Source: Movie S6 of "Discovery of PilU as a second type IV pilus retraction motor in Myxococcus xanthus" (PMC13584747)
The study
The authors examine ATPases related to the type IV pilus motor protein PilT in the rod-shaped soil bacterium Myxococcus xanthus, and test what they do in social (S) motility, the surface movement powered by type IV pili. They compare the parent strain with pil gene deletion mutants, with and without calcium.

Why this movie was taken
It is one of a set of single-cell time-lapses of four strains (parent, ΔpilA, ΔpilT, ΔpilU), all lacking the other, gliding (A) motility system. This one shows ΔpilA, which lacks the major pilin, the main subunit of the pilus fibre, without added CaCl2; a matching movie has 2 mM CaCl2. Cells were spotted on a 0.5% agar pad in 0.5% CTT medium and kept at 33°C for 1 h before filming with a 60× objective. One panel, greyscale, no fluorescent marker; the frame label "IX-PH3" suggests phase contrast. The caption gives 16 s between frames over 30 min, but the printed clock appears to run to about 36 min. Scale bar 20 µm.

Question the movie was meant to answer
Do ΔpilA cells change position on the agar when no calcium is added, and if so, how many and how?

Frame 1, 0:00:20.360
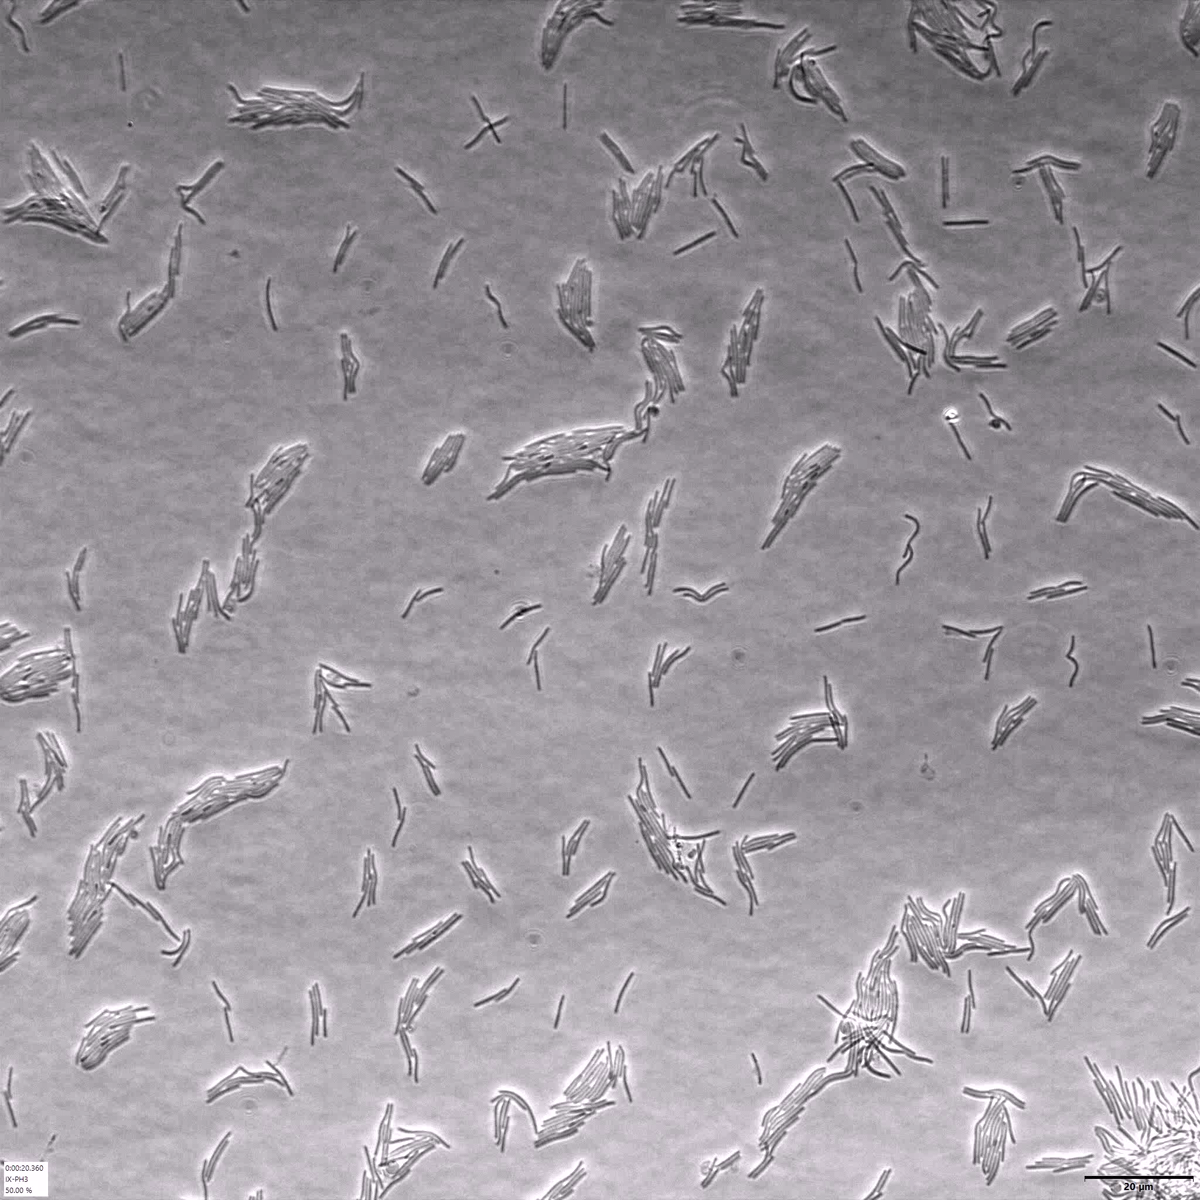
These are *Myxococcus xanthus* rods on soft agar with both of their known engines for surface movement genetically disabled. Normally, in S motility, PilB drives assembly of PilA pilins into fibres at the leading pole. The fibres stick to the surface or to the exopolysaccharide on neighbouring cells, and PilT powers their retraction, pulling the cell forward. This strain has no PilA to build the fibre, and it also lacks the gliding A system. The movie therefore tests whether any displacement persists without pili or added calcium, and sets a baseline for passive shifts from growth, cell-to-cell pushing or drift.

At about 20 s, the population is sparse but patchy. Single rods, mostly about 6–9 µm long, lie among end-to-end pairs, bent chains and side-by-side rafts of up to dozens of cells, with a crowded, partly overlapping clump in one corner. Many pairs and chains are probably sisters still touching after division, and growth during the hour on the pad could have enlarged the rafts, although spotting and capillary forces could also gather cells. Grouping is therefore not evidence of motility. Most cells look intact and evenly phase-dark. One rod ends against a bright, rounded body about 2 µm across, and the rod beside it bends around a dark round body; these could be damaged, rounded-up cells or other particles. A single frame cannot show whether any cell moves, so isolated rods will be the cleanest test.

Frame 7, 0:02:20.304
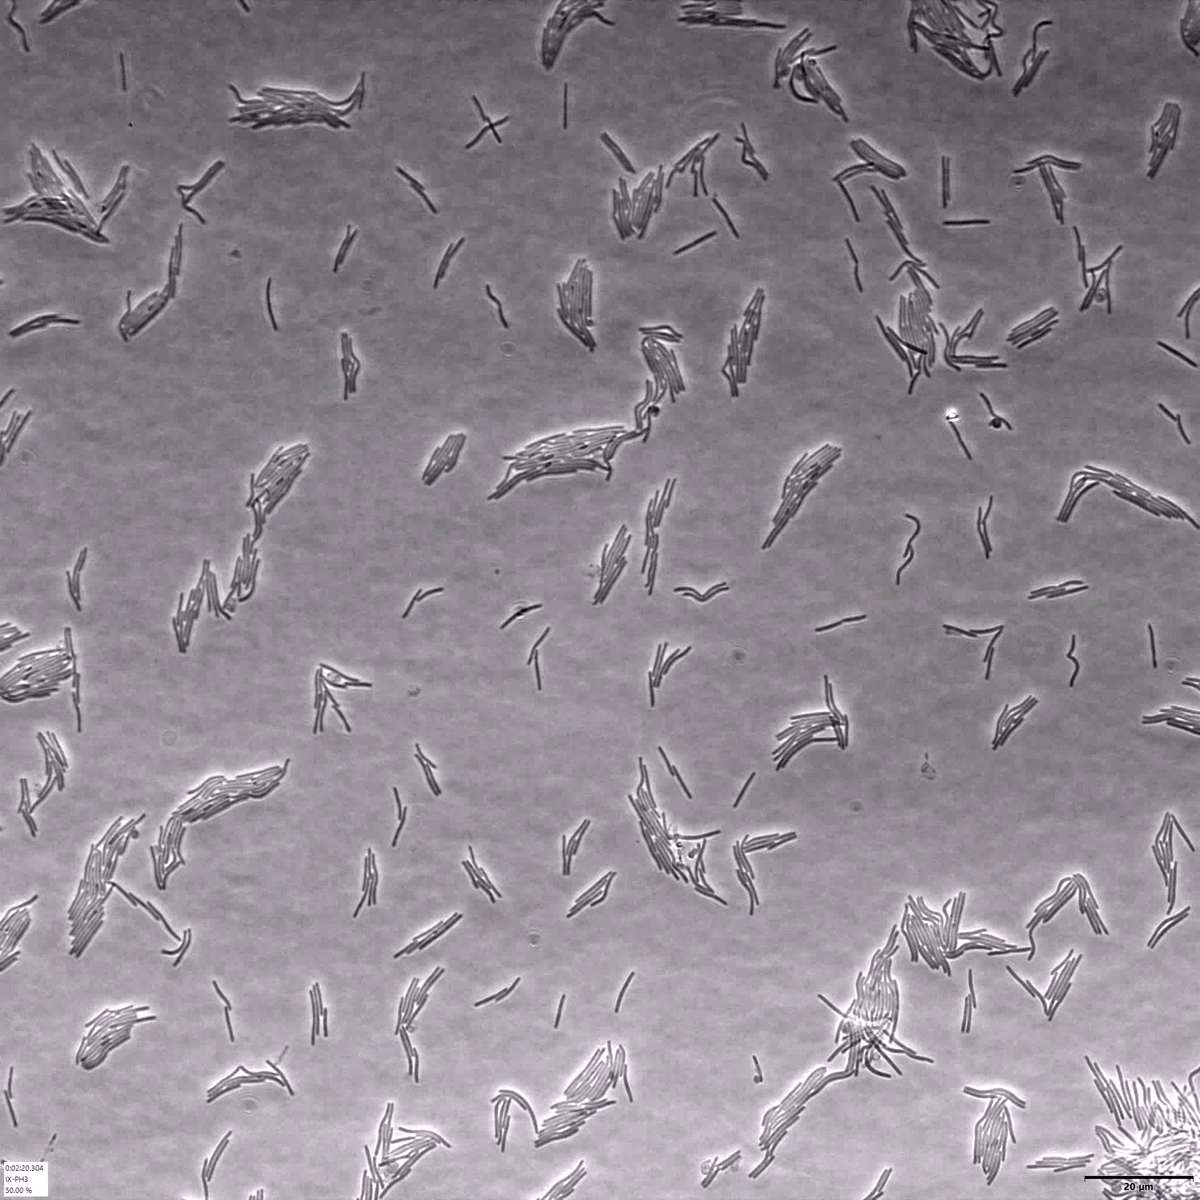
Over these two minutes the ΔpilA cells stay where they are, but one of them collapses. A short, isolated rod that was smooth at 20 s develops a dark knob at one pole at about 1:00–1:20, and its long axis shortens from about 6.7 to 6.0 µm. A change that sudden in a single cell probably means that its wall or envelope failed locally and its contents rounded up there; phase contrast cannot show which layer gave way. The body stays in place, so this is a change of shape and not travel.

All other isolated rods, end-to-end pairs and rafts keep their positions and angles relative to one another, and even loosely attached cells at raft edges do not slide or reverse. Without a pilin fibre to extend, anchor and retract, this is the expected result. The stillness of grouped cells matters as much as that of lone rods, because in other work S motility depends strongly on nearby cells and their exopolysaccharide. Growth has little time to show: a rod would lengthen by well under 0.1 µm. Two minutes is too short to exclude slow or occasional displacement.

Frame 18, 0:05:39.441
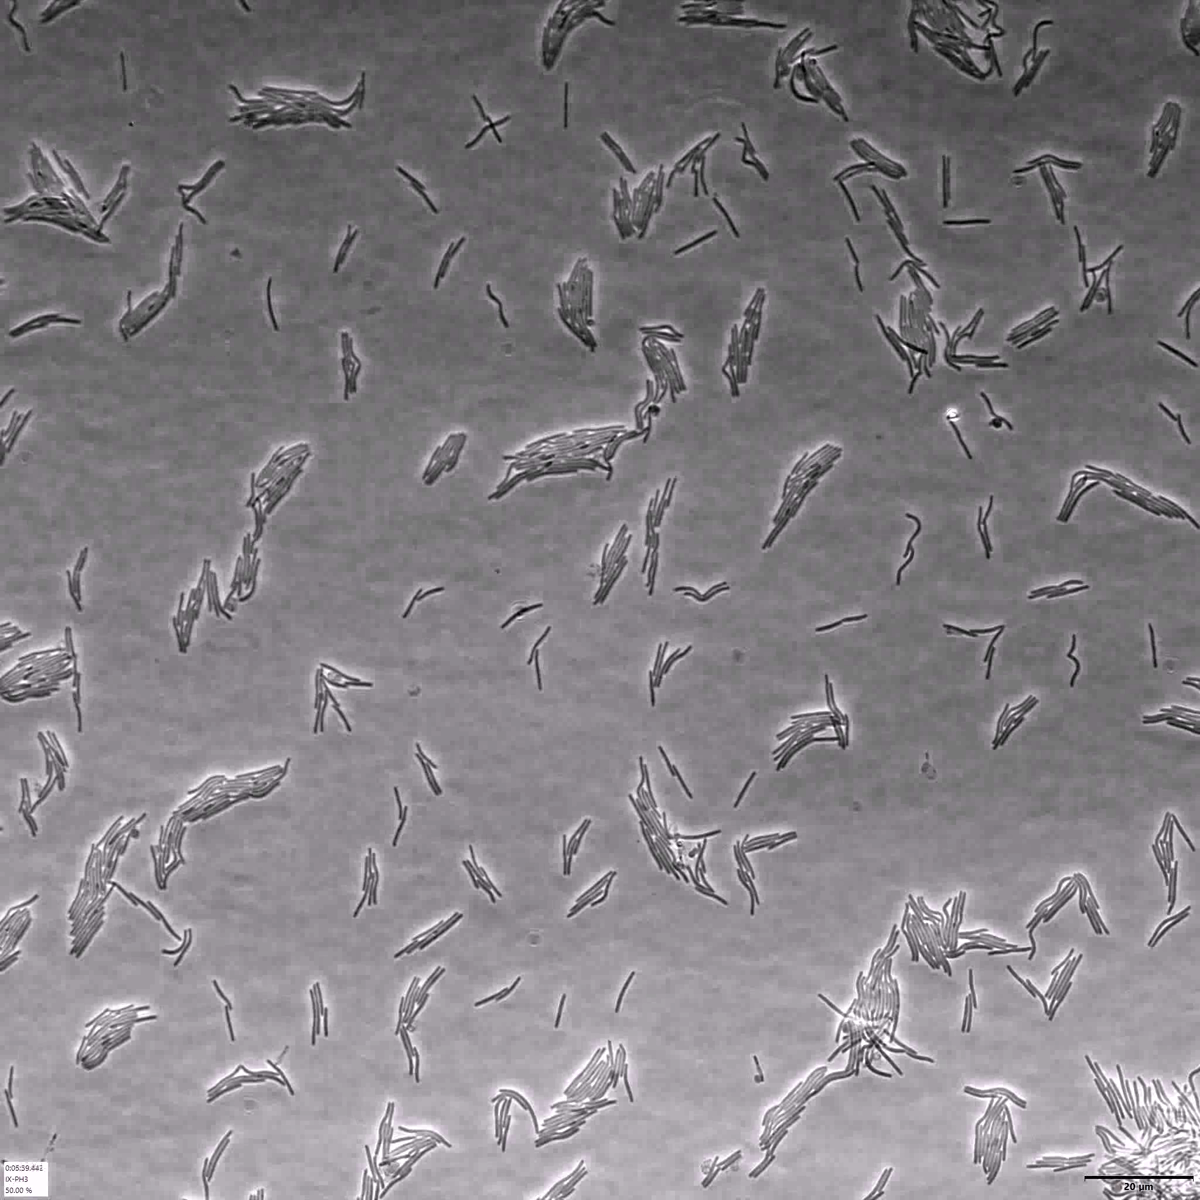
The ΔpilA cells still do not travel. Over more than three further minutes, isolated rods, crossed cells, bent chains and rafts keep the same positions, with no cell gliding out of or joining a group. In other work, S-motile cells move at roughly one to several micrometres per minute, so steady pilus-driven movement should have shifted some cells noticeably by now. Rare or very slow movement is still possible. One small local event does occur: at about 4:20–4:40, an edge cell of a compact raft abruptly gains a notch partway along its bowed outline, probably two sisters parting.

The lone rods do not visibly jiggle or swivel, so they are probably held against the agar by the thin liquid film and surface adhesion. Exopolysaccharide may contribute less here: in other studies, mutants without type IV pili, including pilA deletions, make little of it (PMC5544727). The mutation may therefore remove both the fibre and much of its usual anchor, so stillness alone cannot separate these two losses.

The collapsed short rod keeps its knob and its shortened form, and the rod against the bright body is unchanged.

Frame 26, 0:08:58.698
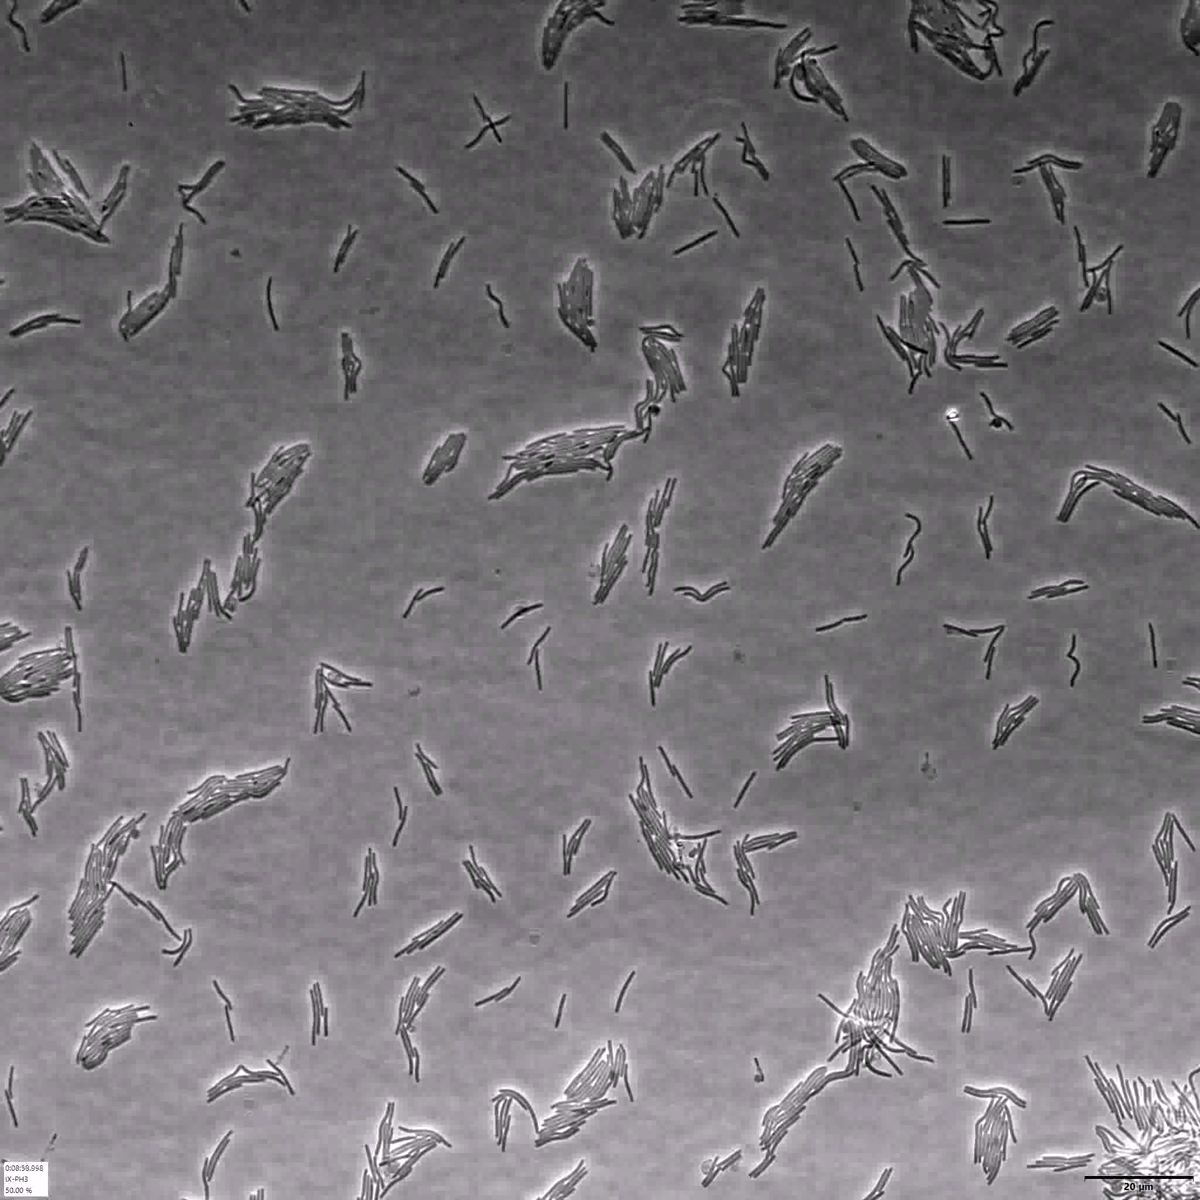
The ΔpilA cells remain in place to almost nine minutes, with lone rods, crossed cells and raft edges showing no travel. Hidden back-and-forth movement is an unlikely explanation: in other work, motile *M. xanthus* reverses roughly every 5–15 minutes, so excursions could cancel out between two time points, but no cell is seen leaving and returning during this interval.

The exception is a joint. At about 7:00–7:40, two rods lying end to end slip out of line, so that their touching tips now sit side by side while their outer ends stay put. This is probably how sisters part: as each elongates against a neighbour it cannot push away, the contact is loaded until the tips slide past one another. The step is only about a cell width and does not continue, unlike pilus-driven travel.

Most cells still look phase-dark and intact, so widespread lysis does not explain the stillness. The parent strain under the same conditions is needed to show that the pad permits S motility and to tie the immobility to the missing pilin.

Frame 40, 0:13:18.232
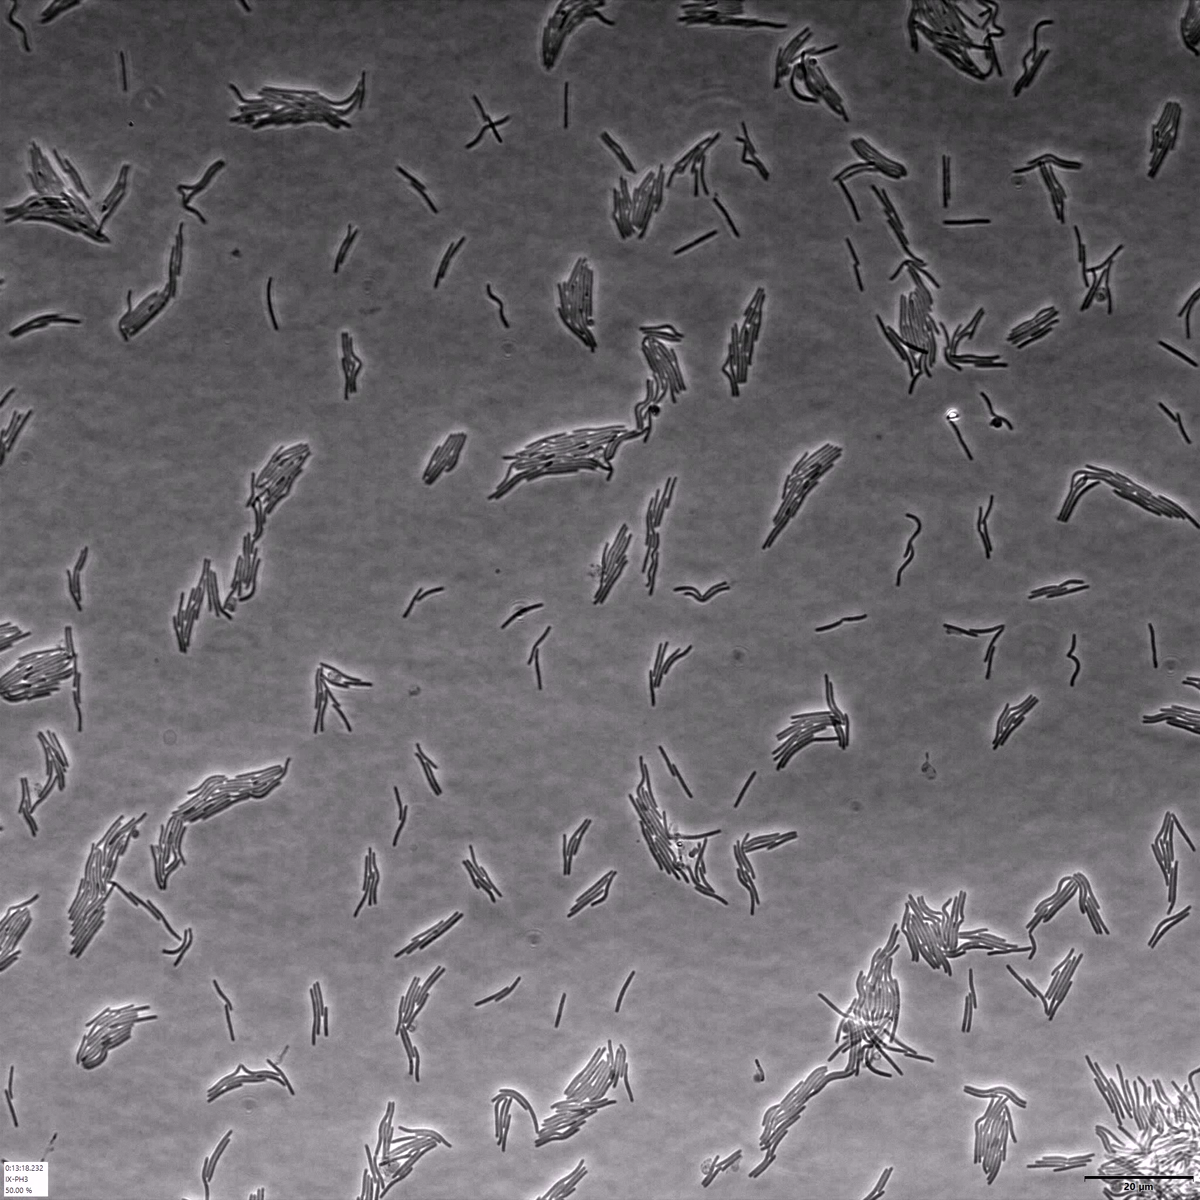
The ΔpilA cells do not travel for more than four further minutes, but they are growing in place. Edge cells of several rafts begin to bow outward by about 0.1–0.2 µm while their two ends stay fixed, as expected when a rod elongates between points stuck to the agar or to neighbours. In *E. coli*, growth between adhering poles likewise causes buckling followed by rapid repositioning of the daughters (PMC5856753). At about 10:20–10:40, two end-to-end cells near the crossed rods spring out of line until their tips overlap, and at about 11:40–12:00 an edge cell of another raft breaks into two offset halves. Both are probably sisters separating.

No lone rod is displaced as a whole by more than about one cell width, roughly 0.5 µm, so average net speed is below about 0.1 µm per minute, well below typical S-motility. The record spans about 13 minutes, so a cell merely pausing around a reversal would probably have resumed travel by now. PilB and PilT may still be present, but without pilin they have no fibre to extend or retract.

The collapsed rod shortens further, to about 4.8 µm, around its knob. The bright-ended rod stays in place.

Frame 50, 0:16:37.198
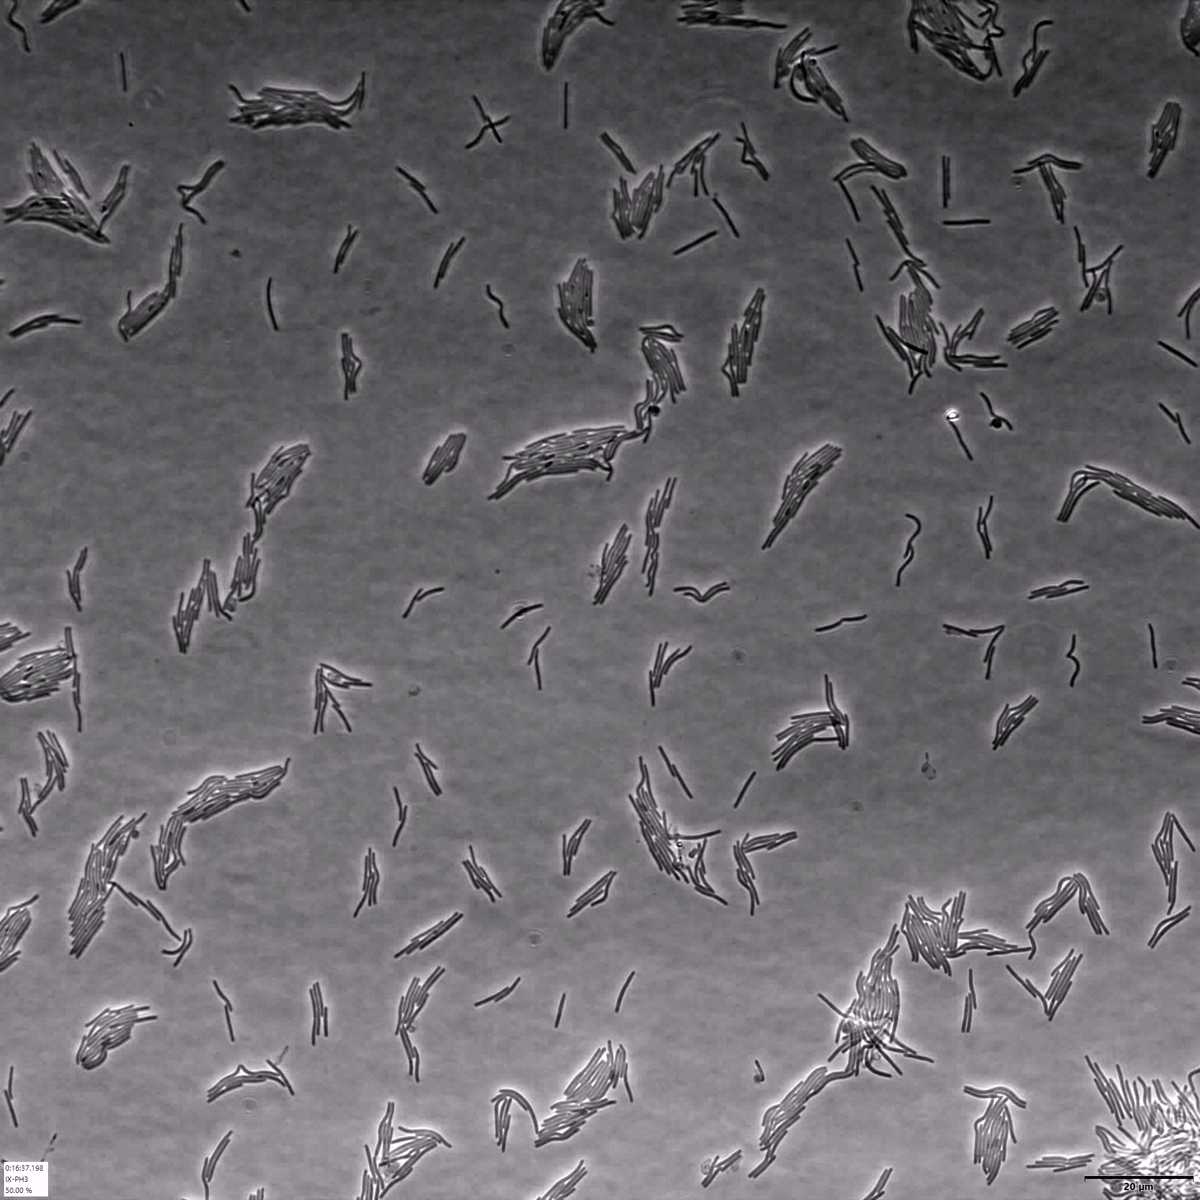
The ΔpilA cells again fail to travel over another 3 min 19 s. Clearly resolved rods match their places at the start to within about one cell width, which lowers the limit on average net speed to about 0.03 µm per minute over the whole record. Cells packed in rafts travel no more than isolated ones, so close contact does not rescue movement. This fits a population in which every cell lacks pilin: neighbours may offer surfaces to pull on, but no cell has a fibre to pull with.

The movement that does occur is what growth would produce. A rod probably gains only about 0.2 µm in these 16 minutes, yet a small gain in length between fixed ends gives a visible sideways bow, and several raft-edge cells are now more arched. At about 14:40–15:00, one sharply bowed cell on the flank of an upright bundle relaxes into two offset halves. It probably divided and released the bending stress stored while it grew. The bright-ended and knobbed rods show little further change.

